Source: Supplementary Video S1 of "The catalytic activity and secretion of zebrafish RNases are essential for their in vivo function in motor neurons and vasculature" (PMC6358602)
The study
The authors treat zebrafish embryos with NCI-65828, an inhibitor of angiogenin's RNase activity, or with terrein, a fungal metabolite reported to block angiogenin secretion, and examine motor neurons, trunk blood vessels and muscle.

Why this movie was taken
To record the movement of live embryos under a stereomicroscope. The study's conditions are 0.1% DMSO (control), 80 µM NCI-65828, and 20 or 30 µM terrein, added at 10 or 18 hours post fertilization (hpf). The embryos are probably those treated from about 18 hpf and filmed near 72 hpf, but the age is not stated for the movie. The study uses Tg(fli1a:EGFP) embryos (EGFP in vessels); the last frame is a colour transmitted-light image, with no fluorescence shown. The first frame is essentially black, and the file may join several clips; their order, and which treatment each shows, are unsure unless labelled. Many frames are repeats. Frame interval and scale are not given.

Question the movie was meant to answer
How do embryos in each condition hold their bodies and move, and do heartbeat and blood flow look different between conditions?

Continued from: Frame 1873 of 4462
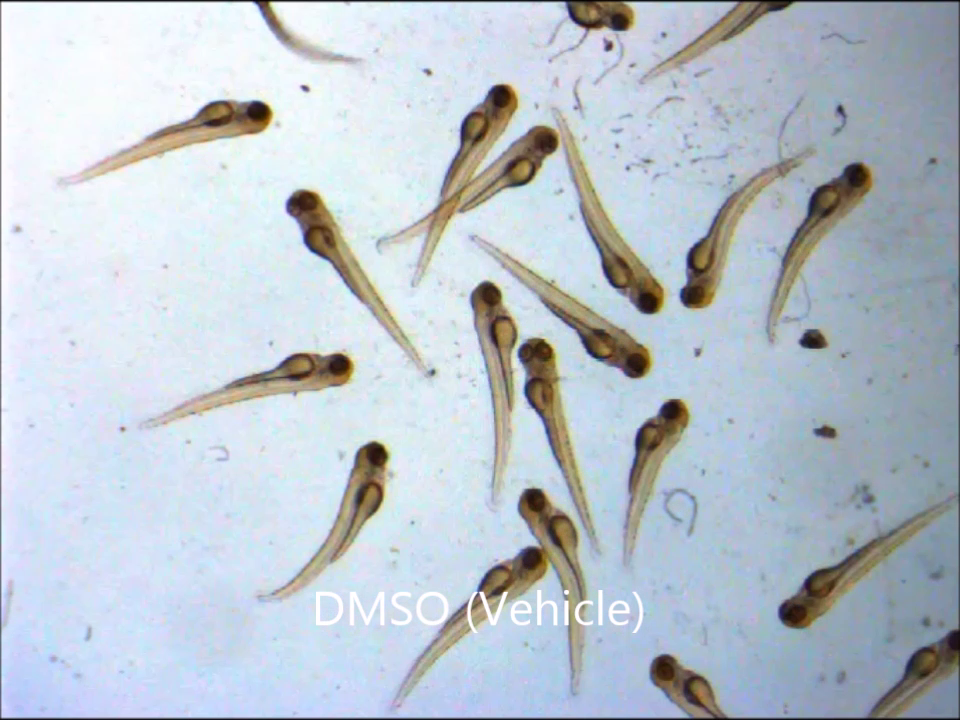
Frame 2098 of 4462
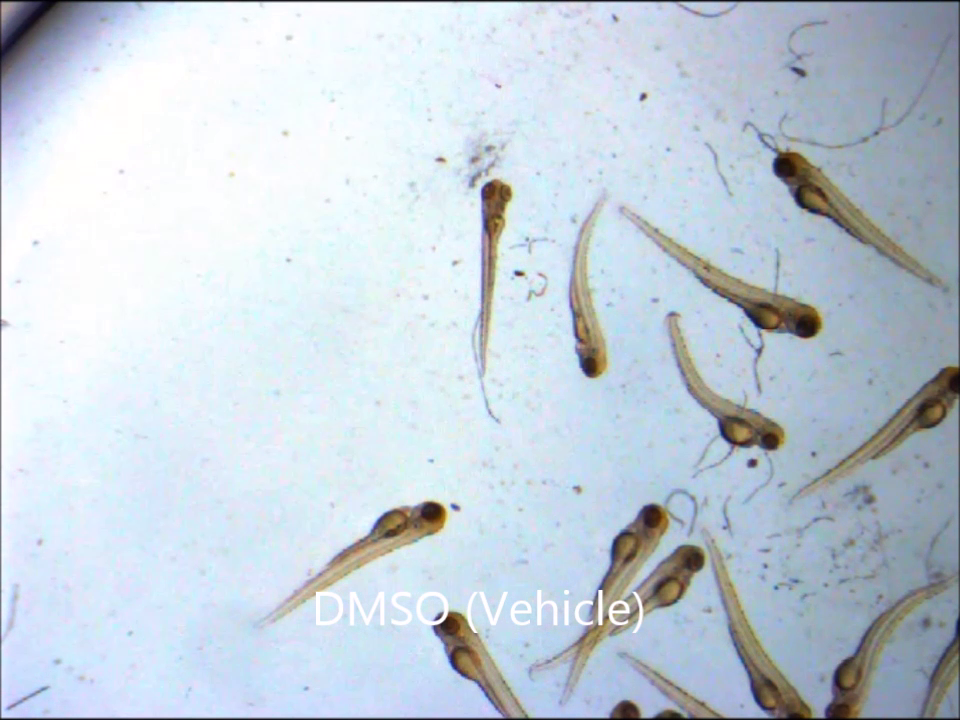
At 72 hpf the control embryos' spinal circuit can drive a swimming bout, and one embryo shows it. Beside the resting group, it appears with its tail curved and its head blurred by motion. It then turns sharply and travels more than two body lengths relative to its neighbours with the tail smeared, before slowing to a stop. Motor neurons are probably exciting trunk muscle alternately on the left and right, though single beats are not resolved. It is probably the swimmer that passed the group before.

It shows both eyes while swimming and stays upright after stopping, whereas most neighbours lie on their sides. Without an inflated swim bladder, which in other work comes later, this posture probably needs active vestibular balance. The neighbours shift only with the dish, so they are resting.

One control at the edge of the group keeps a short trunk bowed dorsally throughout, so mild axial curvature occurs without drug and is part of the baseline. Heartbeat and blood flow remain unresolved.

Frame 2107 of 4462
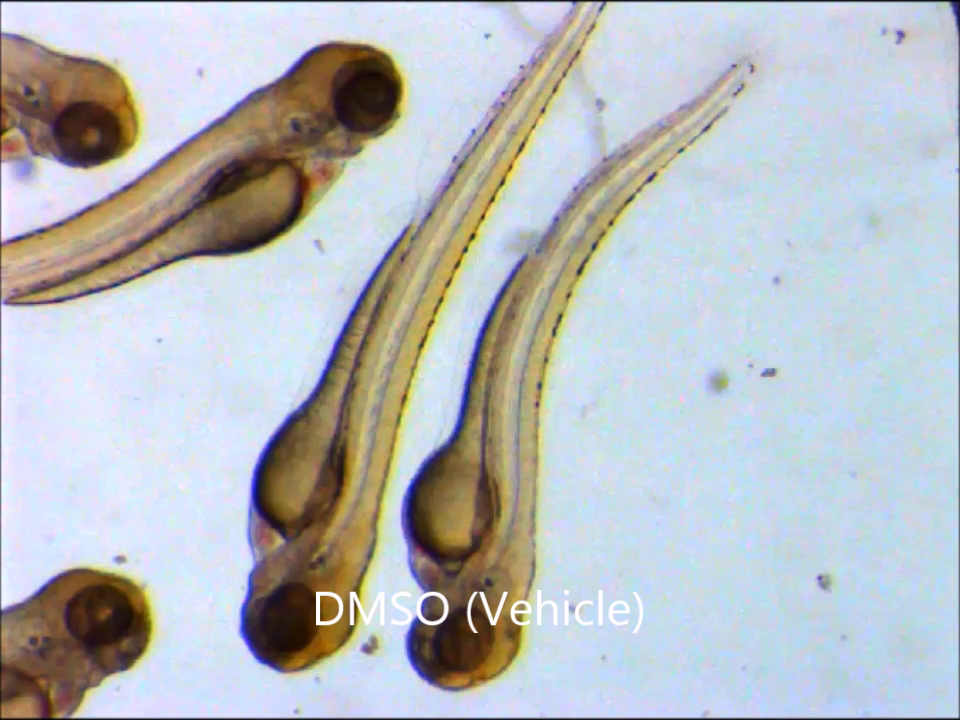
The control larvae, now at higher magnification, have formed a blood-filled heart region, the first direct sign of circulation in this movie. In the upper larva lying on its side, haemoglobin's natural tint marks a patch in the narrow pericardial space between head and yolk, and a denser band along the front of the yolk. These are probably the heart and the venous inflow where blood returning over the yolk collects. The pericardium is not visibly swollen, so there is no sign here of the oedema that poor cardiac function or drug toxicity often causes in other work. Pooled blood alone does not prove flow, and a beat cannot be judged in so short a view.

The ear already holds two otoliths, supporting the idea that vestibular balance is possible. The notochord runs unbroken along the trunk, and the right-hand larva's tail curves dorsally, adding to the mild control curvature. None of these larvae swims.

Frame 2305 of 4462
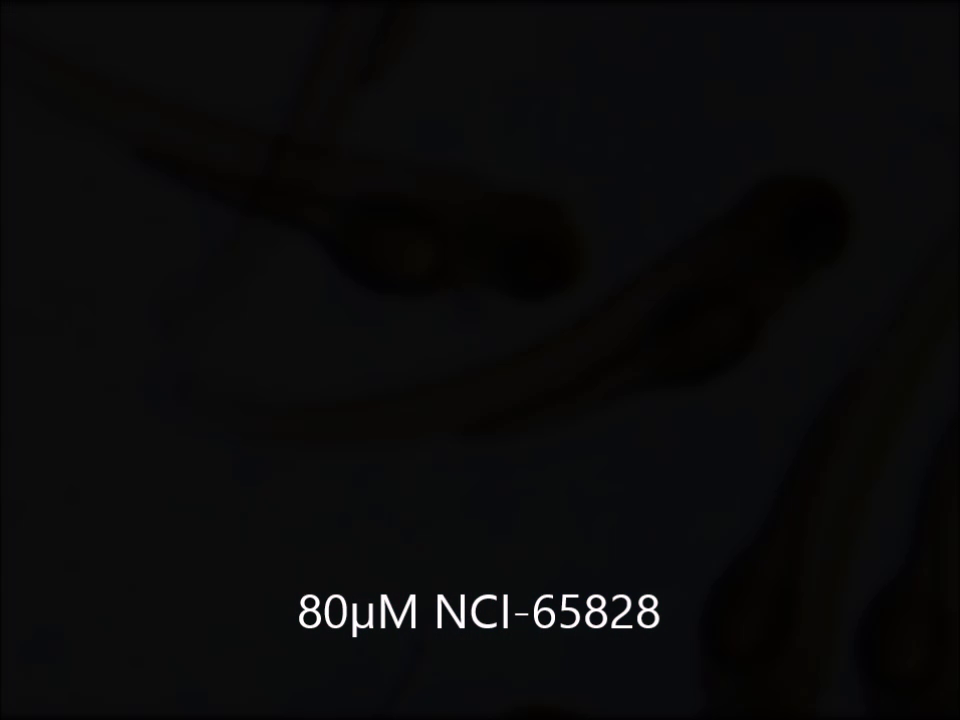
The control heart is probably beating, the first sign in this movie that blood is being pumped and not just pooled. In the larva lying on its side, whose body stays still, the patch ahead of the yolk fills and fades repeatedly: it turns round and dark, pales or merges with the band on the yolk, then fills again, while nearby ear and trunk tissue keeps its tint. The band itself persists. This fits blood entering the atrium from the yolk inflow, passing to the ventricle and leaving on each cycle. The views are too sparse to give a rate or rhythm, and flow in trunk vessels is not resolved.

The pericardium remains narrow, and none of the larvae bends or swims; their shared displacement is the dish moving. This larva's tail, now fully in view, curves gently toward its back, extending the mild curvature seen in controls.

The NCI-65828 caption again arrives early, over the same control larvae fading out, so no drug effect at 72 hpf is visible yet.

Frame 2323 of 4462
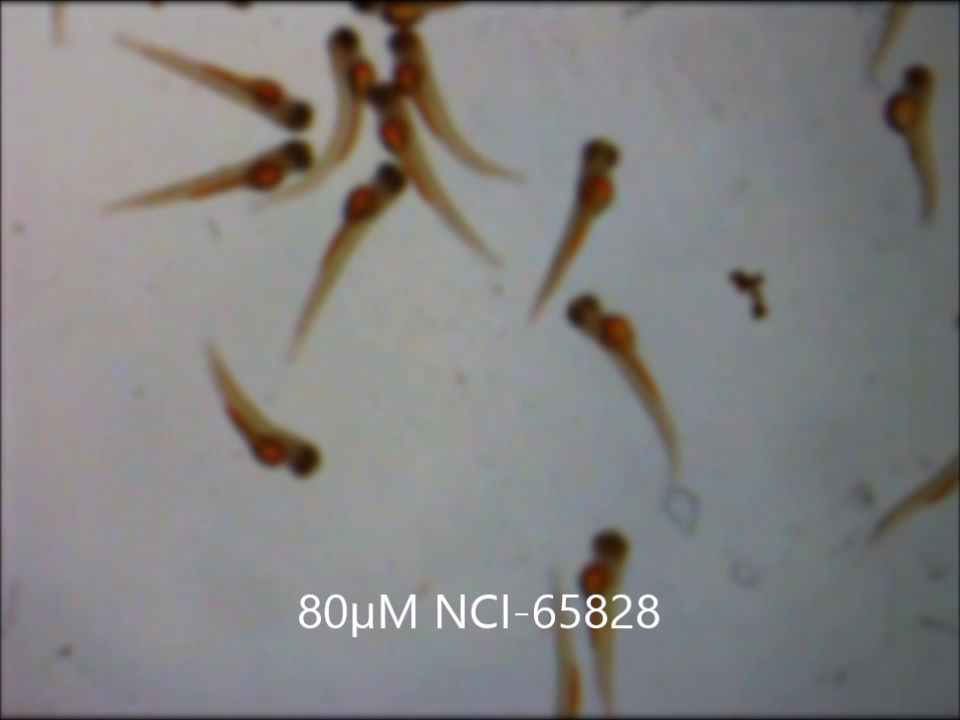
The NCI-65828-treated embryos, now at 72 hpf, have straightened the head, pigmented the eyes and lengthened the trunk, so the drug has not stopped overall development. About eleven whole animals are visible. Most bodies are straight or gently bowed; one apart from the cluster curves its tail strongly toward its back, and a central one bends its tail in a shallow arc. None has the sharp hook seen at 27 hpf, which weakens my reading of that hook as lasting, though individuals cannot be matched.

Several yolks look rounder than in controls, perhaps from slower yolk use or fluid around the heart, but blur merges yolk and pericardium. Yolk and ventral trunk also look strongly tinted: NCI-65828 is an azo compound and may accumulate there, so this tint should not be read as blood.

No embryo changes posture in this brief view, which fits rest as well as paralysis. Heartbeat and flow are unresolved in this group.

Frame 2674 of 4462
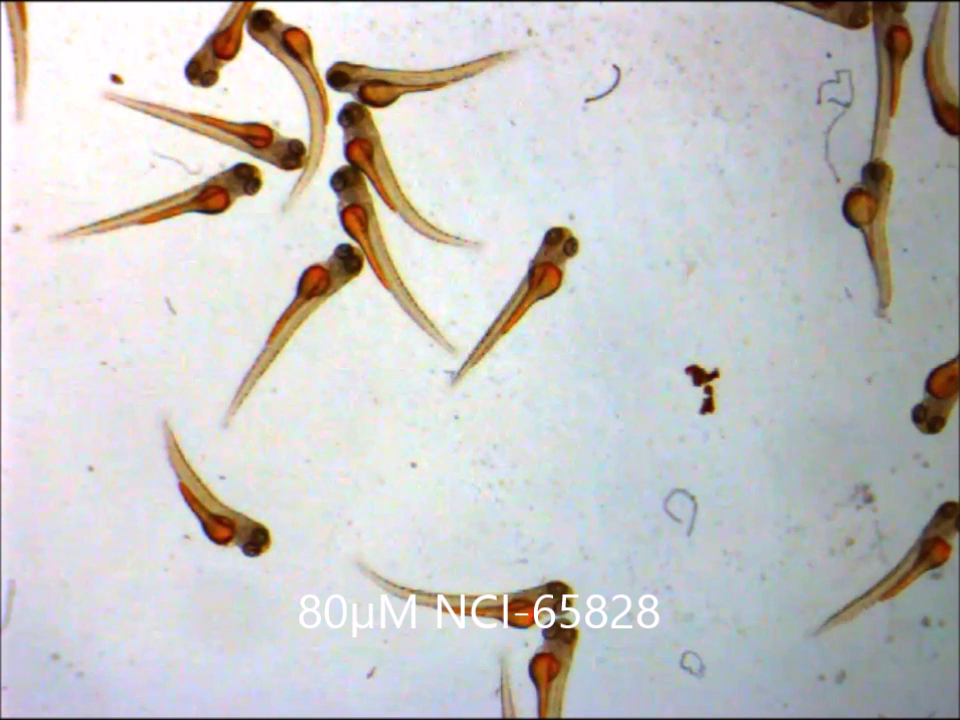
The NCI-65828-treated embryos are not all paralysed at 72 hpf: two move themselves, so their motor neurons probably drive trunk muscle despite the drug. One swings its head round through well over a right angle, pauses, then turns on in the same direction and travels roughly a body length in total, ending against another embryo. Every turn is toward its back, the side its bowed tail curves to, so asymmetric trunk shape or weak balance may bias its path. Unlike the control swimmer, its yolk stays to one side. In the cluster, a second embryo curls its tail around two neighbouring heads, moves forward and pushes the pair into new positions. No probe is visible. The others move mainly with the dish, which does not separate rest from weakness.

The sharper view corrects my rounder-yolk reading: most yolks are small ovals with a tapering extension, much as in controls. One embryo keeps a large, pale, round yolk, probably reflecting slow yolk use or swelling. Several trunks stay bowed, but controls also bowed mildly. Heartbeat and flow remain unresolved.

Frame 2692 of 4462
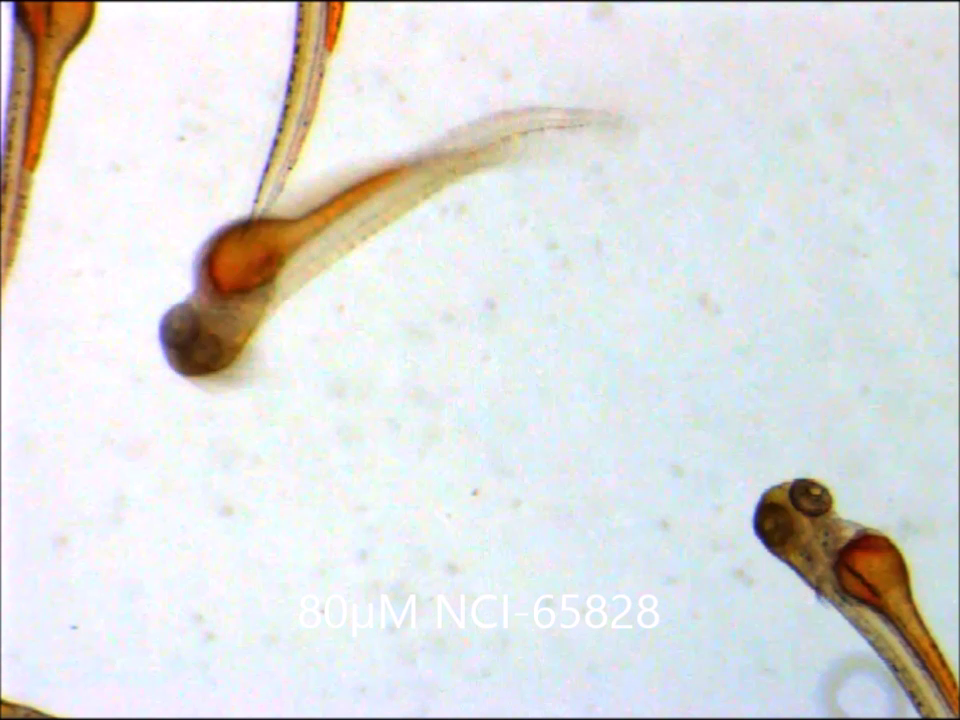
At 72 hpf the NCI-65828 larvae, now at higher magnification, hold their tint mainly in the yolk and its extension, while trunk muscle stays pale. This fits my guess that the azo compound accumulates in lipid-rich yolk, and the tint could mask the blood that marked the control heart region. In the sharp larva, the space between head and yolk looks narrow and pale, with no gross oedema or clear blood patch. The dark line crossing its yolk could be blood returning to the heart or just a yolk edge, so heartbeat and flow remain unresolved.

The central larva has a doubled tail outline while its neighbours are sharp, so it may be moving, though different depth would also blur it and its position does not visibly change. Its paler rim around the yolk may be blur rather than swelling.

Pigment cells line the neighbours' trunks, so the drug has not abolished neural crest migration. The lower-magnification group stayed still before the cut.

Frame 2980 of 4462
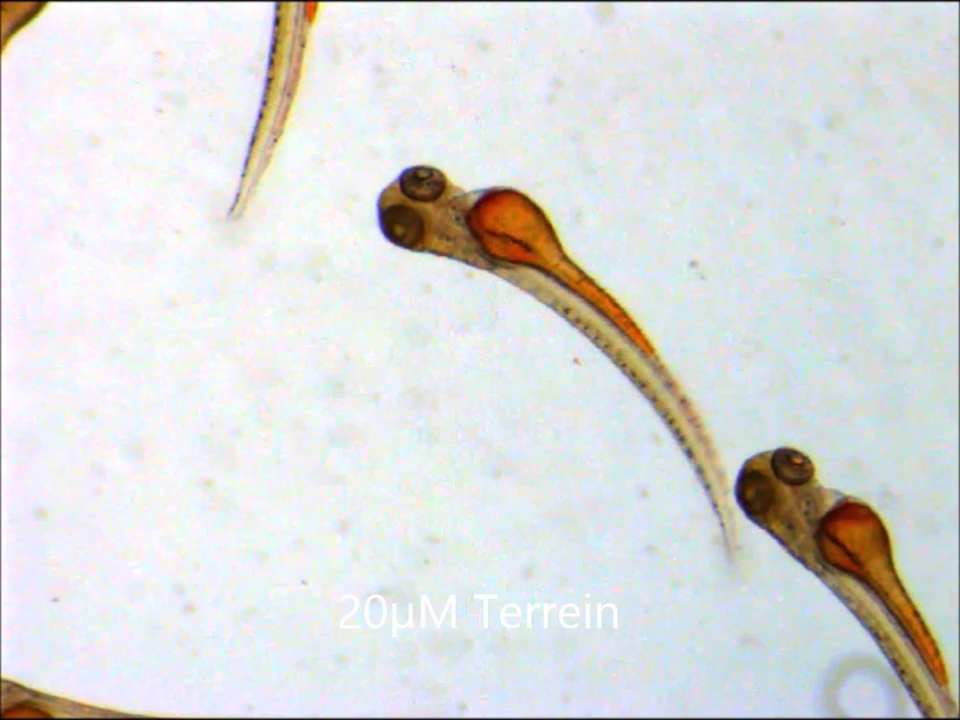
The NCI-65828 larva can sustain propulsion but cannot hold a straight course. The central animal swings its heading through about three quarters of a turn, always toward its back, and its head traces a loop less than a body length across. This confirms that its earlier blur was motion. Neighbours keep their orientation, so the dish is not rotating. It then slows but still creeps forward.

Its motor neurons are therefore probably still driving rhythmic trunk contraction. The body stays bowed dorsally and partly rolled, with the yolk to one side, so the curved axis probably steers each thrust into a circle. Weak vestibular balance, uneven muscle drive or general toxicity could do the same. The lower-magnification turner behaved alike and may be the same animal.

A dark line on the yolk recurs in both this larva and its neighbour, so it is probably anatomical, perhaps blood, but heartbeat and flow remain unresolved. The terrein caption is early; these are still the NCI-65828 larvae.

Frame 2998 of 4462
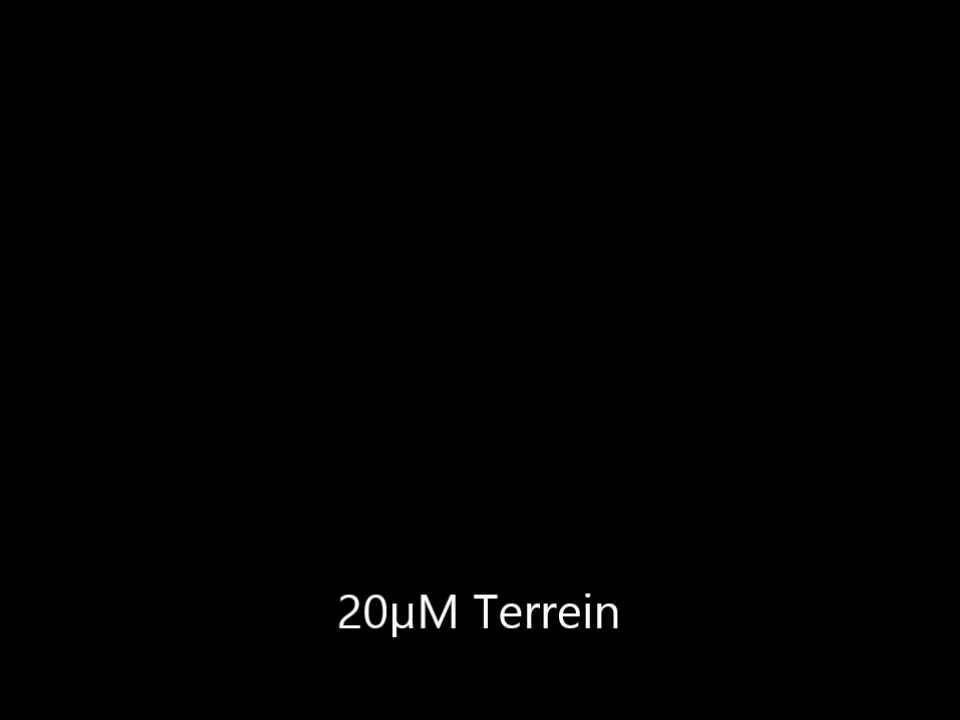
The NCI-65828 larvae show no clear new behaviour before their clip ends. The central larva stays bowed toward its back and partly rolled with its yolk to one side, while its neighbours hold their orientation. Its head may creep slightly forward and its tail tip shift a little, which would fit weak residual tail beats, but the changes are too small to count as a firm event in the fading image. Its circling has therefore stopped or paused without the trunk straightening. This supports a lasting axial curve rather than a bend held only during swimming, although steady muscle tone could do the same.

The 20 µM terrein caption now stands on black, so no terrein-treated larva is visible at 72 hpf yet, and the darkness says nothing about their condition. Heartbeat and blood flow under NCI-65828 remain unresolved, so whether poor perfusion contributed to the abnormal swimming stays open.

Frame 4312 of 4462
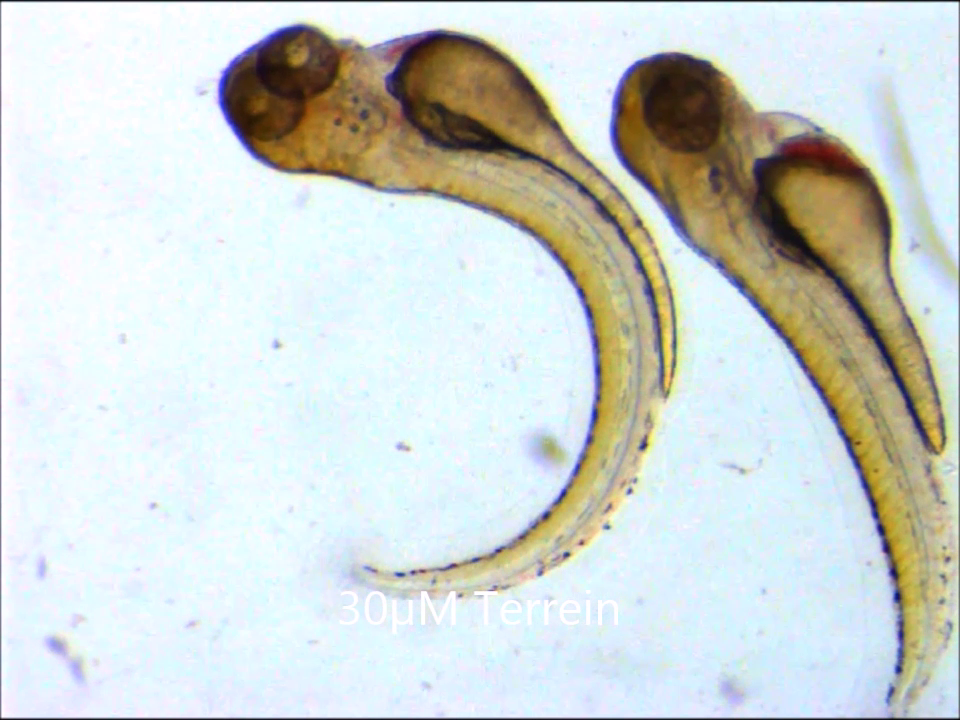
By 72 hpf, terrein at either dose leaves larvae able to swim, but several circle toward their backs, so motor output persists while steering is abnormal. In 20 µM, about a dozen larvae are visible, mostly bowed toward the back, two strongly. One swims a full loop about a body length across and another turns round repeatedly; most others rest. At higher magnification, an arched larva circles the same way with its tail smeared by beating. A dark, shrunken, motionless body is probably a dead embryo. In 30 µM, one larva circles and a strongly arched one pivots toward its back, yet a straighter one swims in, settles and swims on. As under NCI-65828, the curved axis may steer each thrust; weak balance could do the same.

At higher magnification, an extremely arched 30 µM larva lurches about a yolk length with its tail smeared while debris stays put. It is probably swimming weakly, and its arch persists. Its neighbour's blood patch ahead of the yolk fills and fades, so its heart is probably beating, but a dense pool and domed pericardium hint at weak pumping or mild oedema. Neither terrein group has the strong yolk tint of NCI-65828, supporting accumulation of that compound.

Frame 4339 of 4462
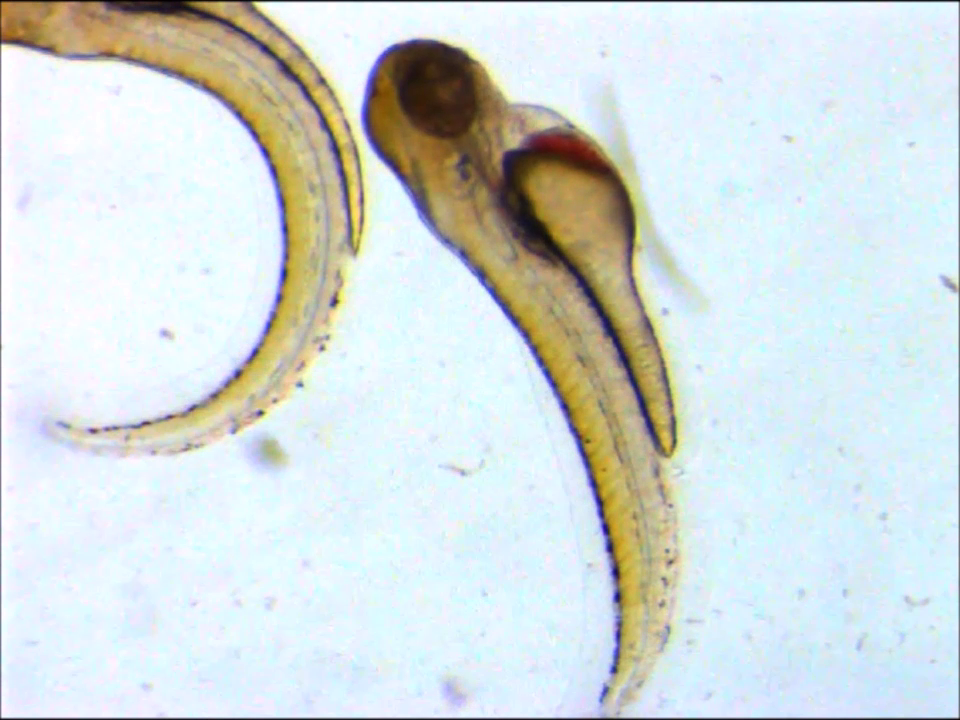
The strongly curved larva keeps its dorsal arch while it moves again, so a lasting axial curve is more likely than a passing contraction. Judged against debris carried by the moving dish, it slides nearly one yolk length toward its belly side, without bending further or turning round. The neighbour shifts much less over the same period, so a shared water current does not easily explain the movement. Because this repeats its earlier lurch, weak tail beats are the likelier cause: a larva on its side bends toward and away from the viewer, and thrust along so curved a trunk could push it sideways. Single beats are not resolved, and the motion carries it nowhere near as far as the control swimmer.

The neighbour keeps its dense blood pool at the yolk front and its pale, domed pericardium. The forward patch stays faint in these frames, partly through blur, so it adds little to the earlier sign of beating. A persistent pool could mean poor forward pumping, but controls also hold a blood band there, and trunk flow is not visible.

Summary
Spinal motor neurons excite segmented trunk muscle, the notochord and muscle keep the axis straight, and the heart moves blood from the yolk veins forward. At 27 hpf (frames 604–1702), embryos in all four conditions coiled and re-extended asynchronously with no probe visible. This suggests spontaneous spinal activity and working neuromuscular transmission. Some NCI-65828 embryos had short, wavy or hooked tails, though others were as long as controls (901–1144); terrein embryos resembled controls. By 72 hpf, controls were mostly straight and resting. One swam more than two body lengths (1873–2098), and a control heart filled and emptied, so it was probably beating (2107–2305). NCI-65828 larvae were often bowed, though some controls were too; one turned toward its back (2323–2674), and at higher magnification one circled (2692–2980). In both terrein groups most larvae were bowed toward the back and a few were strongly arched. Several circled toward their backs in 20 µM (3025–3730) and 30 µM (3753–4160), while one straighter 30 µM larva swam on. An extremely arched 30 µM larva only lurched weakly (4177–4339).

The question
The movie answers this partly. Movement and posture at 27 hpf are fairly clear: no group was paralysed, and only NCI-65828 embryos showed obvious tail defects (901–1144, against 604–847, 1198–1396 and 1459–1702). At 72 hpf every group still moved. The control swimmer travelled away from its starting place (1889–1969), whereas moving NCI-65828 and terrein larvae mostly turned or circled toward their backs (2323–2980, 3025–4160). This fits the opening card's claim of motor defects, but rates were not measured and only one control swam in view. A heart was probably beating in controls (2209–2289) and in one 30 µM terrein larva (4233–4305), which also had a dense blood pool and domed pericardium. Heartbeat under NCI-65828, any heart rate, and trunk flow in all groups stayed unresolved. Nerve, muscle, vascular and toxic causes cannot be separated.

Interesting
First, NCI-65828 and terrein larvae circled toward their backs, the side their bodies curved to, although the two drugs are meant to act at different steps. A fixed axial curve may steer each thrust, or balance may be impaired. The turning is clear, the cause a guess. High-speed filming, with trunk shape measured under anaesthesia and vestibular reflex tests, would separate these.

Second, the order of defects differed between drugs. Short or hooked tails appeared at 27 hpf under NCI-65828 but had no sharp counterpart among its 72 hpf larvae, whereas terrein embryos looked normal at 27 hpf and bowed later. This could mean delayed growth that recovers, loss of the worst affected embryos, or a later target for terrein. Confidence is low because individuals were not matched. Embryos housed singly and imaged repeatedly would decide it.

Third, most NCI-65828 yolks were strongly tinted, unlike control and terrein yolks, but a large, round one stayed pale (2674). The azo compound may accumulate in yolk lipid, with uptake or yolk metabolism failing in that larva. The difference is clear, but its cause is uncertain. Measuring compound and lipid in dissected yolks and bodies would test this and show how much drug reaches nerve and muscle.

